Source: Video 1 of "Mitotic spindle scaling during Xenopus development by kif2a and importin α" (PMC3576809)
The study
The authors prepare cytoplasmic extracts from Xenopus laevis embryos at different cleavage stages, mainly stage 3 (4 cells) and stage 8 (about 4000 cells), arrest them in mitosis, and use them to ask how the size of the mitotic spindle is set as cells become smaller during early development.

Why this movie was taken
To measure the behaviour of single microtubules in each extract, away from the spindle. Purified human centrosomes, which nucleate microtubules, were added to stage 3 or stage 8 extract with Alexa 488-labelled tubulin (shown in grey; bright lines are microtubules). No living cells are filmed. After about 5 min of equilibration, fluorescence images were taken every 5 s for 2 min (25 frames; clock printed top left, 0 to 120 sec). Two panels side by side; they are not labelled, and from the caption order the left is probably stage 3 and the right stage 8, but this is unsure. No scale bar is visible or stated.

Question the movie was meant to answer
How do individual centrosome-nucleated microtubules change in length over time in each extract, and do the two extracts differ?

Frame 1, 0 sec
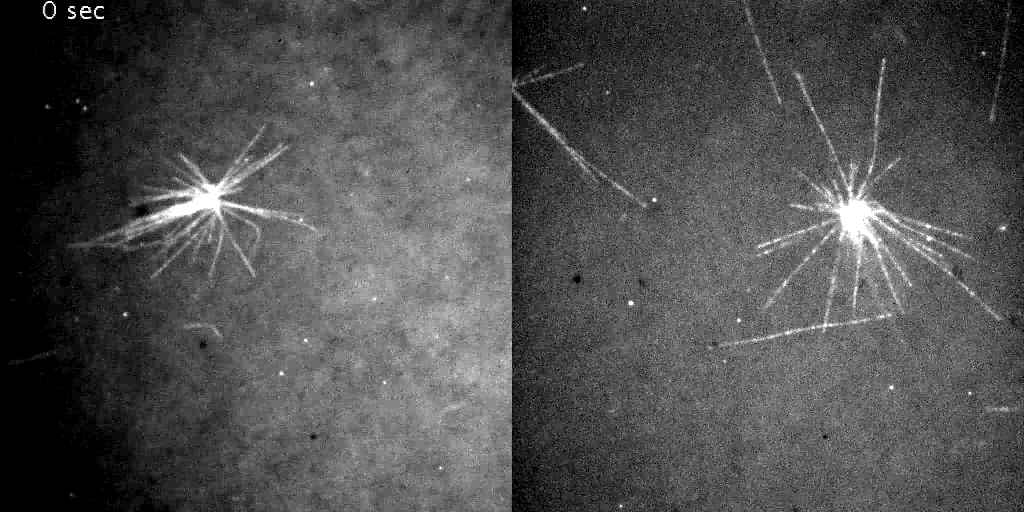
Each panel holds a purified human centrosome in mitotic frog-egg-type cytoplasm, here from cleaving embryos, and each centrosome has already built an aster from the extract's tubulin. In other work, γ-tubulin ring complexes on the centrosome template microtubules, whose plus ends point outward and exchange subunits. Each plus end grows while it keeps a GTP-tubulin cap, shrinks after losing it (catastrophe), and sometimes recovers (rescue). Mitotic cytoplasm normally makes catastrophe frequent, through destabilisers such as kinesin-13s opposed by growth promoters such as XMAP215. The experiment asks whether this balance differs between early and later embryos, which could contribute to spindle size.

After about 5 min of equilibration, both asters carry microtubules of very unequal lengths, as expected if each end switches independently, although one frame cannot show which are growing. The left aster (probably stage 3) is compact, with overlapping or bundled microtubules on one side and one strongly bent. The right aster (probably stage 8) has straighter, more separate microtubules, several reaching farther. Other microtubules lie apart from it, perhaps from centrosomes outside the field or released ones. Unassembled tubulin gives the background haze, uneven on the left, so faint tips there may be missed. Length alone cannot separate growth speed from catastrophe rate.

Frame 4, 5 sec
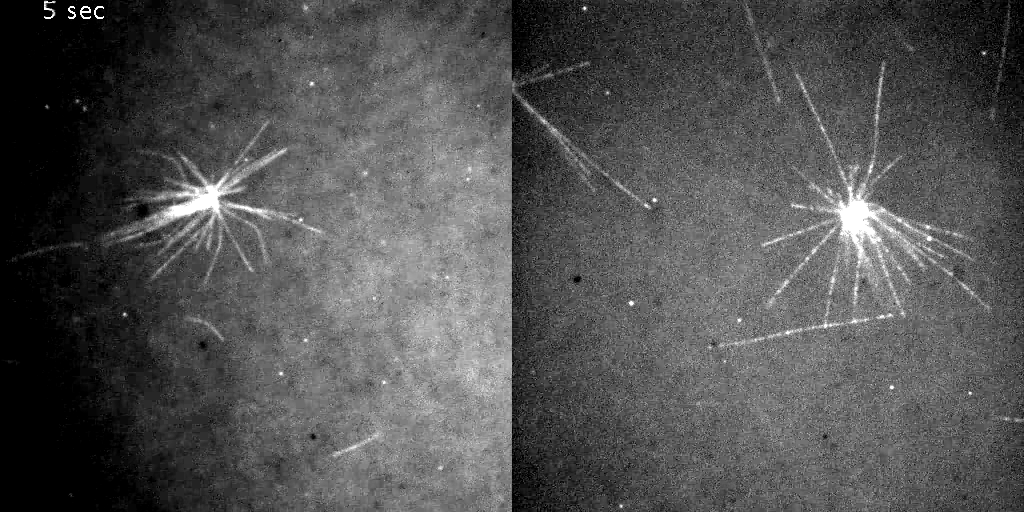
Microtubules in the left aster are being lengthened and also moved. On its crowded side, a thin microtubule advances outward past the bundle several times faster than any attached tip grows, and by 15 s its rear is separated from the aster by a gap. That speed, with the clean gap behind, suggests a detached microtubule sliding outward, released or broken from the centrosome, rather than plus-end growth. Motors on the coverslip make microtubules glide in frog extracts unless vanadate blocks them (PMC6519983), so motor-driven gliding is a reasonable guess; flow is less likely because the centrosome and bright specks stay put. Free microtubules nearby also shift or straighten, and one far below the aster appears at full length within one 5 s step, so it landed or came into focus rather than grew there.

The strongly bent microtubule extends and partly unbends, and a long one on the opposite side lengthens slightly, consistent with plus-end growth. In the right aster, most microtubules barely change, but one of the longest retracts slightly, probably after catastrophe, though a small tilt out of focus could mimic it. So tip position alone cannot be used as length for mobile microtubules, and the extracts cannot yet be compared.

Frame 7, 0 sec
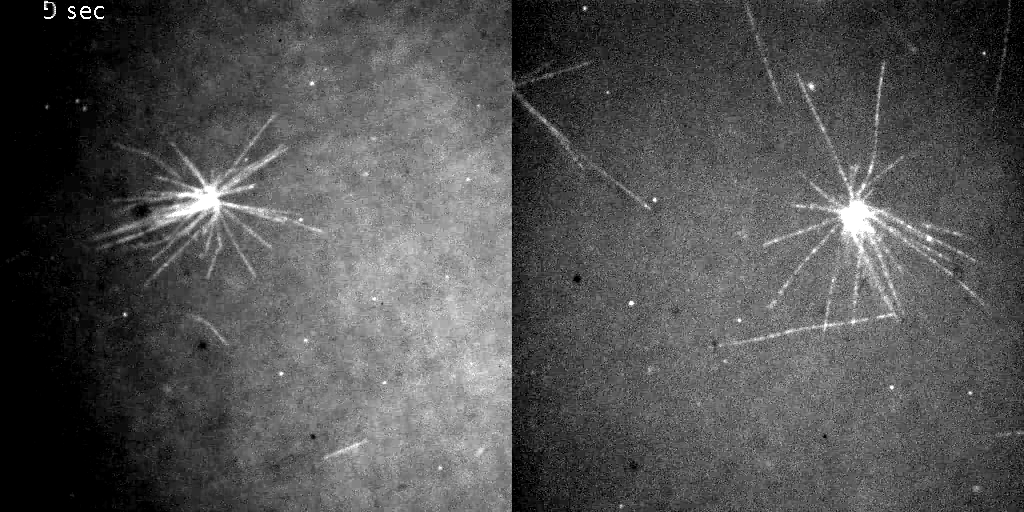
Forces on free microtubules, as well as tip dynamics, are still reshaping the left extract. The detached microtubule does not slide steadily: its visible part shortens and tilts, its outer end first steps back toward the aster, and it is then lost in the dimly lit margin, so neither continued travel nor depolymerisation can be read from its disappearance. Far below the aster, another free microtubule buckles into a hook, then straightens and ends up displaced lengthwise at similar length. That suggests force along the filament against a local obstacle or anchor, and supports motor-driven gliding without identifying the motor.

The strongly bent aster microtubule springs straight within about 10 s, probably by elastic recoil, and then loses roughly a fifth of its length, so its tip has probably switched to shrinkage after its earlier growth. Neighbours, including several on the lower side, lengthen modestly, consistent with plus-end growth.

In the right extract most aster microtubules hold their length, while one from the neighbouring cluster shortens beside a stable partner, as expected if each end switches independently. Growth and shrinkage are now both visible, but too few ends have switched for a stage comparison.

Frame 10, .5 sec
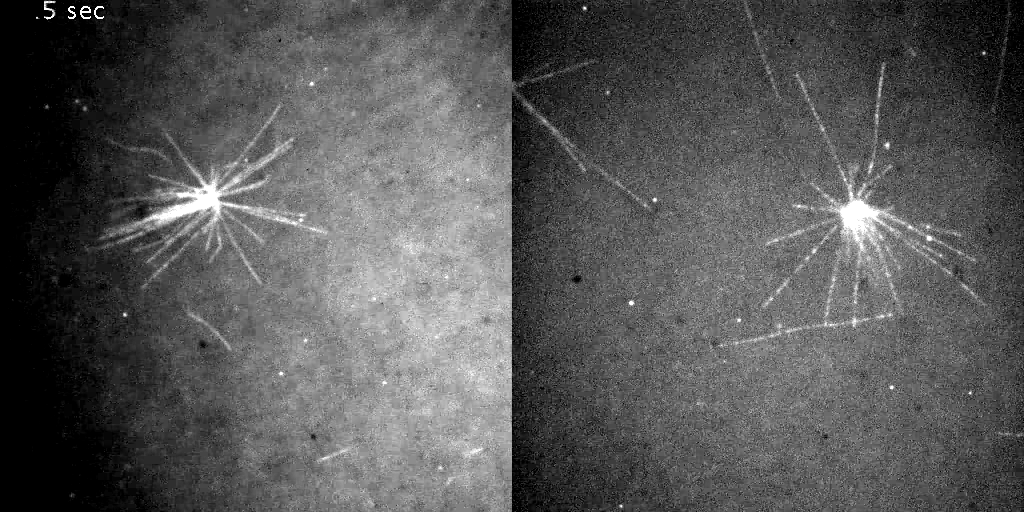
The left extract now holds growing and shrinking microtubules on the same centrosome, direct support for each plus end switching independently. On the lower side of the left aster, a kinked microtubule shortens progressively toward its bend, and the neighbour that recently sprang straight keeps losing length, as expected after catastrophe. Between them a straight one lengthens steadily, as does one on the upper side. Since they share the same cytoplasm, the difference probably lies in each tip's GTP cap rather than in local tubulin supply. In the right aster, a short upper microtubule retracts by about a sixth, while most long ones barely move; in the adjacent cluster the upper microtubule lengthens slightly.

Forces persist in the left extract. A free microtubule far below the aster slides along its axis until about 40 s and then stalls; its trailing end advances more than its leading end, so it has probably also lost subunits, about a quarter of its length. An upper aster microtubule becomes wavy as its tip moves outward, suggesting it is pushed or pulled as well as possibly growing. These few tips still cannot establish a stage difference.

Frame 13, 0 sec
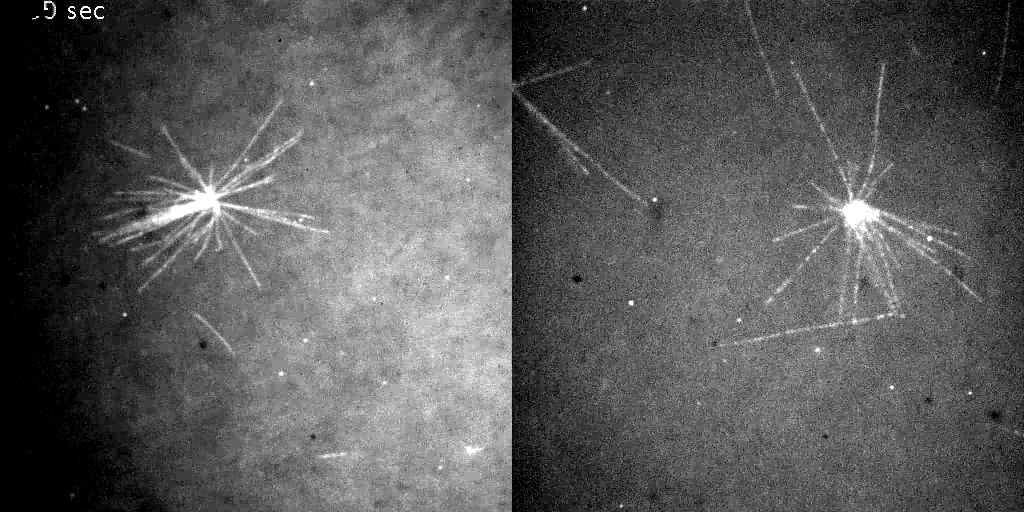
The left aster has probably lost continuity in another microtubule. The wavy upper one now appears as an isolated outer segment with a gap behind it, while its outer end barely moves. Breakage under bending, followed by loss of the inner part, would explain this; release and minus-end shortening, or the middle leaving focus, could look similar. Neighbours on the opposite upper side keep lengthening, consistent with sustained plus-end growth, while the lower microtubule that had sprung straight goes on shrinking.

Below the aster, a free microtubule's trailing end hooks and is then drawn straight as the leading end inches forward, with nearly unchanged total length. This fits force along the filament against a brief obstacle, and makes end loss unnecessary for this step. The free microtubule far below mainly pivots and is somewhat shorter, so its gliding has slowed.

In the right aster, one long upper microtubule begins to grow. A long lower one vanishes at 50 s, is back at 55 s, and by 60 s has swung closer to its neighbour; so brief a disappearance must be a tilt out of focus or behind the neighbour, not depolymerisation and regrowth. Growth thus continues in both extracts, but a stage difference is not yet evident.

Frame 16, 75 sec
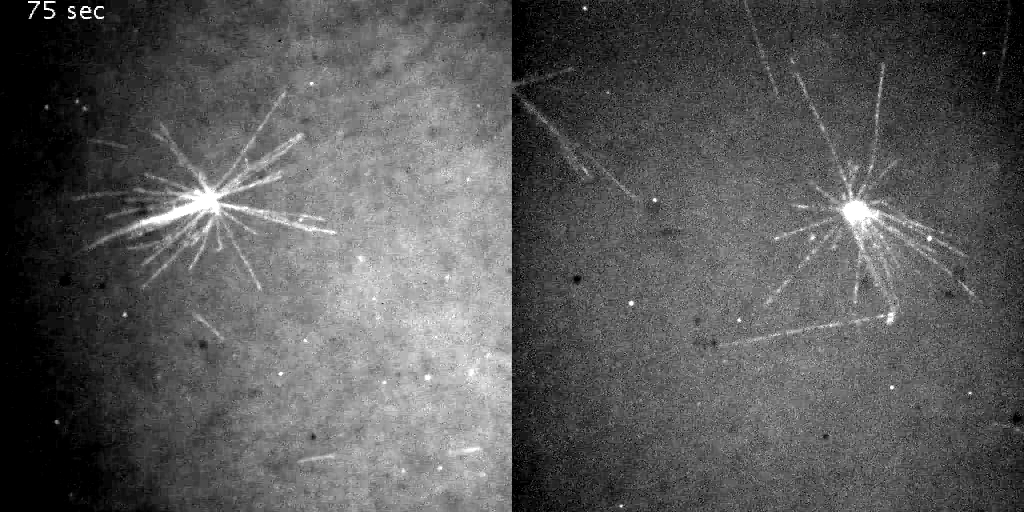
Free microtubules in the left extract now show end loss, lengthening and gliding as separate processes. The one just below the aster loses about 30% of its length in 15 s: the end that had been advancing retreats while the other stays put, so catastrophe at that end explains this better than sliding. The detached segment beside the upper aster instead moves farther outward and pivots at similar length, supporting the earlier reading of release or breakage. Far below, one free microtubule's leading end advances almost twice as far as its trailing end, and a brighter neighbour extends at one end while the other stays fixed. Both therefore gain length, by growth or by overlapped filaments sliding apart, so gliding alone does not explain them.

Left aster tips also reach outward, most markedly on the crowded side and slightly opposite, probably by growth, though sliding within the bundle could add reach.

In the right extract, the lower aster microtubule that swung toward its neighbour fades beside it by 65 s and is no longer separate at 70 s. Tilting out of focus or merging is likelier than fast shrinkage, since it vanished and came back once already. In the adjacent cluster, the upper microtubule, which had been growing, retracts by about a fifth, a switch from growth to shrinkage. These few events still do not establish a stage difference.

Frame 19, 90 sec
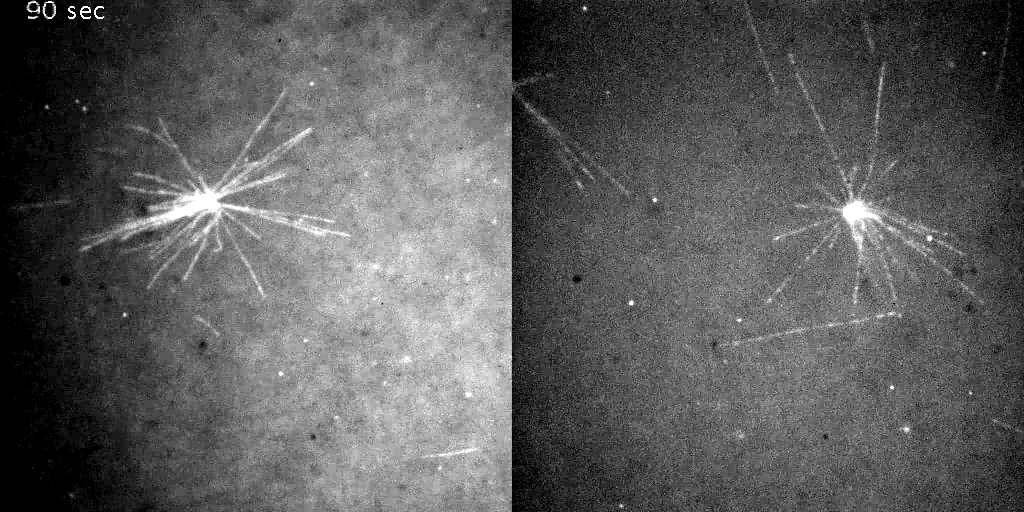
Tip switching, release and gliding all remodel the left aster, while many attached plus ends keep growing. A long microtubule on the lower side of the crowded flank loses about a tenth of its length by 80 s and has regrown most of it by 90 s, consistent with catastrophe followed by rescue. Nearby, a thin microtubule becomes a separate segment, with a widening gap behind it, and slides outward at roughly similar length. Its rear advances too, so force along the filament explains this better than growth.

Meanwhile the opposite long lower microtubule and several others lengthen modestly, as expected of tips keeping their GTP caps. Far below, one free microtubule shortens while shifting along its axis and vanishes within about 10 s, consistent with catastrophe without rescue. Its brighter neighbour abruptly becomes longer and fainter along its new part, perhaps by growth or by two overlapped filaments sliding apart. Shrinkage of the free microtubule nearer the aster has slowed.

In the right extract, one long upper microtubule keeps growing: bright new lattice is added beyond a bleached older part whose speckles stay in place, so this is tip assembly, not sliding. Most others barely change. In the adjacent cluster the upper one retracts to about half its peak length and a lower one also shortens. A segment appearing above the aster probably drifted or moved into focus. A stage difference remains unproven.

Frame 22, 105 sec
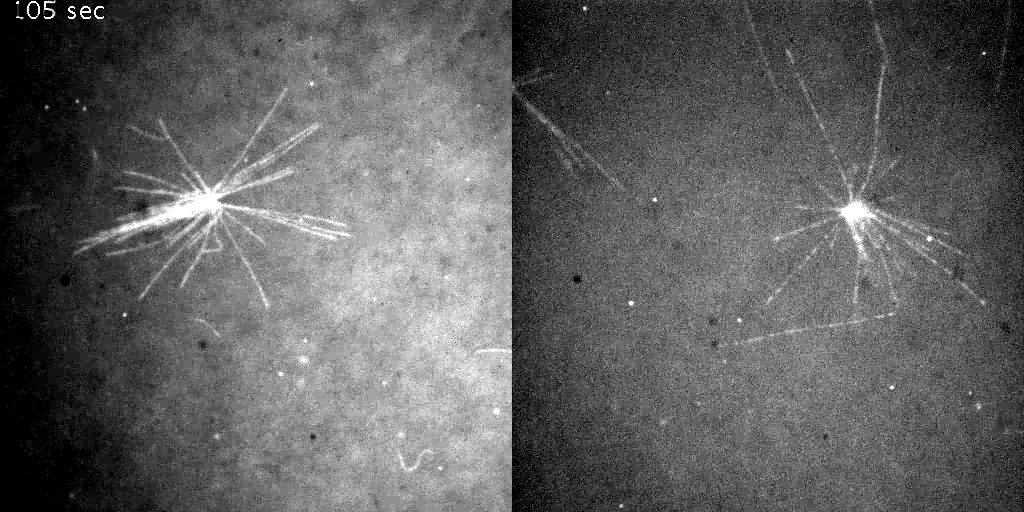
Force along free microtubules now bends one sharply in the left extract. The bright one far below the aster hooks at one end within 5 s, then arches, then forms a U by 105 s, without obvious loss of contour length. Compression of a gliding filament whose leading end has stuck would explain this, probably with motors still pushing behind; rapid depolymerisation would not. Another free microtubule glides in from the field's edge, while the detached segment on the crowded side fades into the dim margin.

Attached plus ends keep growing modestly on several sides of the left aster. The rescued lower microtubule now exceeds its earlier length, and the one that sprang straight and then shrank is lengthening again, a second rescue. The short hooked microtubule below the centrosome extends its hook until it meets a neighbour, perhaps by growing against an obstacle.

In the right extract, the free segment above the aster reaches the tip of a long upper microtubule that has kept its length, making a kinked line. Overlap is as likely as end-to-end joining. The other long upper microtubule still grows slowly. In the adjacent cluster, a lower microtubule shortens clearly, consistent with catastrophe. The stage comparison remains open.

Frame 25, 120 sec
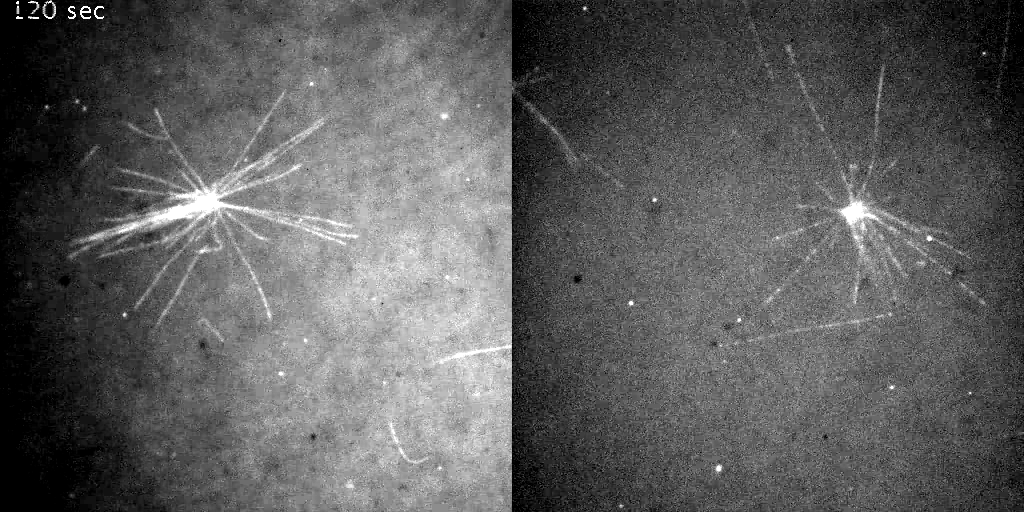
Sustained plus-end growth now dominates the left aster: the long lower microtubule lengthens a little at each step, and tips on the crowded side and part of the upper side also advance. One lower microtubule instead moves its tip outward several times faster than its neighbours for all of the last 15 s. Its inner part becomes hard to trace to the centrosome beyond the point where the hooked neighbour touches it, so release and outward sliding is likelier than polymerisation, though an outer part entering focus could contribute.

Force on free microtubules is partly relieved. The U-shaped one opens into a J without obvious loss of contour length, as expected if the stuck end or a motor let go and stored bending energy recoiled. The microtubule entering from the edge moves inward, then almost stops, again suggesting intermittent motor engagement, though its hidden rear leaves growth possible.

In the right extract, the free segment separates from the long upper microtubule and then disappears, favouring overlap over end-to-end joining. Most attached microtubules barely change. The left aster thus looked more active, but one aster per extract and unlabelled panels cannot establish a stage difference.

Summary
Centrosomes template microtubules whose outward plus ends probably grow while a GTP-tubulin cap persists and shrink after catastrophe, while force on the lattice moves and bends filaments. At 0 s both asters carried microtubules of unequal length. The left aster then expanded: several traceable microtubules on its upper and lower sides ended roughly half again as long, and some short ones tripled. Two left microtubules grew, shrank and regrew, consistent with catastrophe and rescue. Segments also separated from this aster and slid outward. Free microtubules glided, paused and buckled, one forming a U by 105 s that opened to a J by 120 s.

In the right extract, one long upper microtubule grew by nearly a fifth after about 50 s, several attached ones held their length, and several shortened by 10–20%, some only in the first minute. A lower one vanished by 70 s, probably out of focus or beside its neighbour. In the neighbouring cluster, one microtubule grew until about 45 s, then shrank to half its peak length by about 85 s. Right filaments lost about half their contrast while the free-tubulin haze stayed level, as expected of bleached, slowly exchanging polymer; stable tips kept their place, so bleaching alone does not explain the shortening. Individual ends behaved independently, but the left extract favoured net growth.

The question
Partly answered. Individual microtubules grow, nearly stall or shorten, even on one centrosome. Over 120 s almost every traceable attached left microtubule gains length, whereas on the right only one long one clearly grows and the rest hold or shorten. If left is stage 3, this fits less net growth at stage 8. Panel order is supported by the same study's labelled EB1 movie, which puts stage 3 on the left, but is not proven. The one growing right tip advances at a pace close to the left tips, if magnifications match, and four example EB1 comets in that movie are no slower at stage 8. Both hint that fewer ends keep growing, perhaps through more frequent catastrophe or pausing, rather than slower polymerisation; too few ends switch here to measure catastrophe or rescue frequency. Sliding, focus and bleaching confuse some tips, and brightening of the left background could reveal faint ends near its dim margin. The right microtubules often started longer, so final length alone would mislead. Unlabelled panels, no scale and one main aster per extract prevent a firm stage conclusion.

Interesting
1. A long free microtubule beneath the right aster keeps both ends and its fluorescent speckles almost fixed from 0 to 120 s, so it neither slides nor visibly exchanges subunits at its ends. It could be capped, paused or stuck to glass. The persistence is clear; the cause is not. Passivated glass and end-binding protein imaging (EB1) would help separate these.

2. Free microtubules glide and buckle mainly in the left extract. Motor activity could differ between extracts, or surface attachment between chambers. Movement is fairly certain, motor drive moderately so, a stage difference weak. Vanadate, which prevents motor-mediated gliding in frog extract (PMC6519983), would test motor drive; blocking dynein or kinesin-5 with matched coverslips and polarity marks would identify the motor.

3. Segments leave the left aster's crowded side and slide outward, and another separates after its microtubule becomes wavy. Release or breakage could supply free microtubules for a spindle. Separation is fairly convincing, but severing versus minus-end release is unknown. Faster imaging with labelled γ-tubulin, and inhibiting katanin, would distinguish them; replicate asters would show whether it is common.

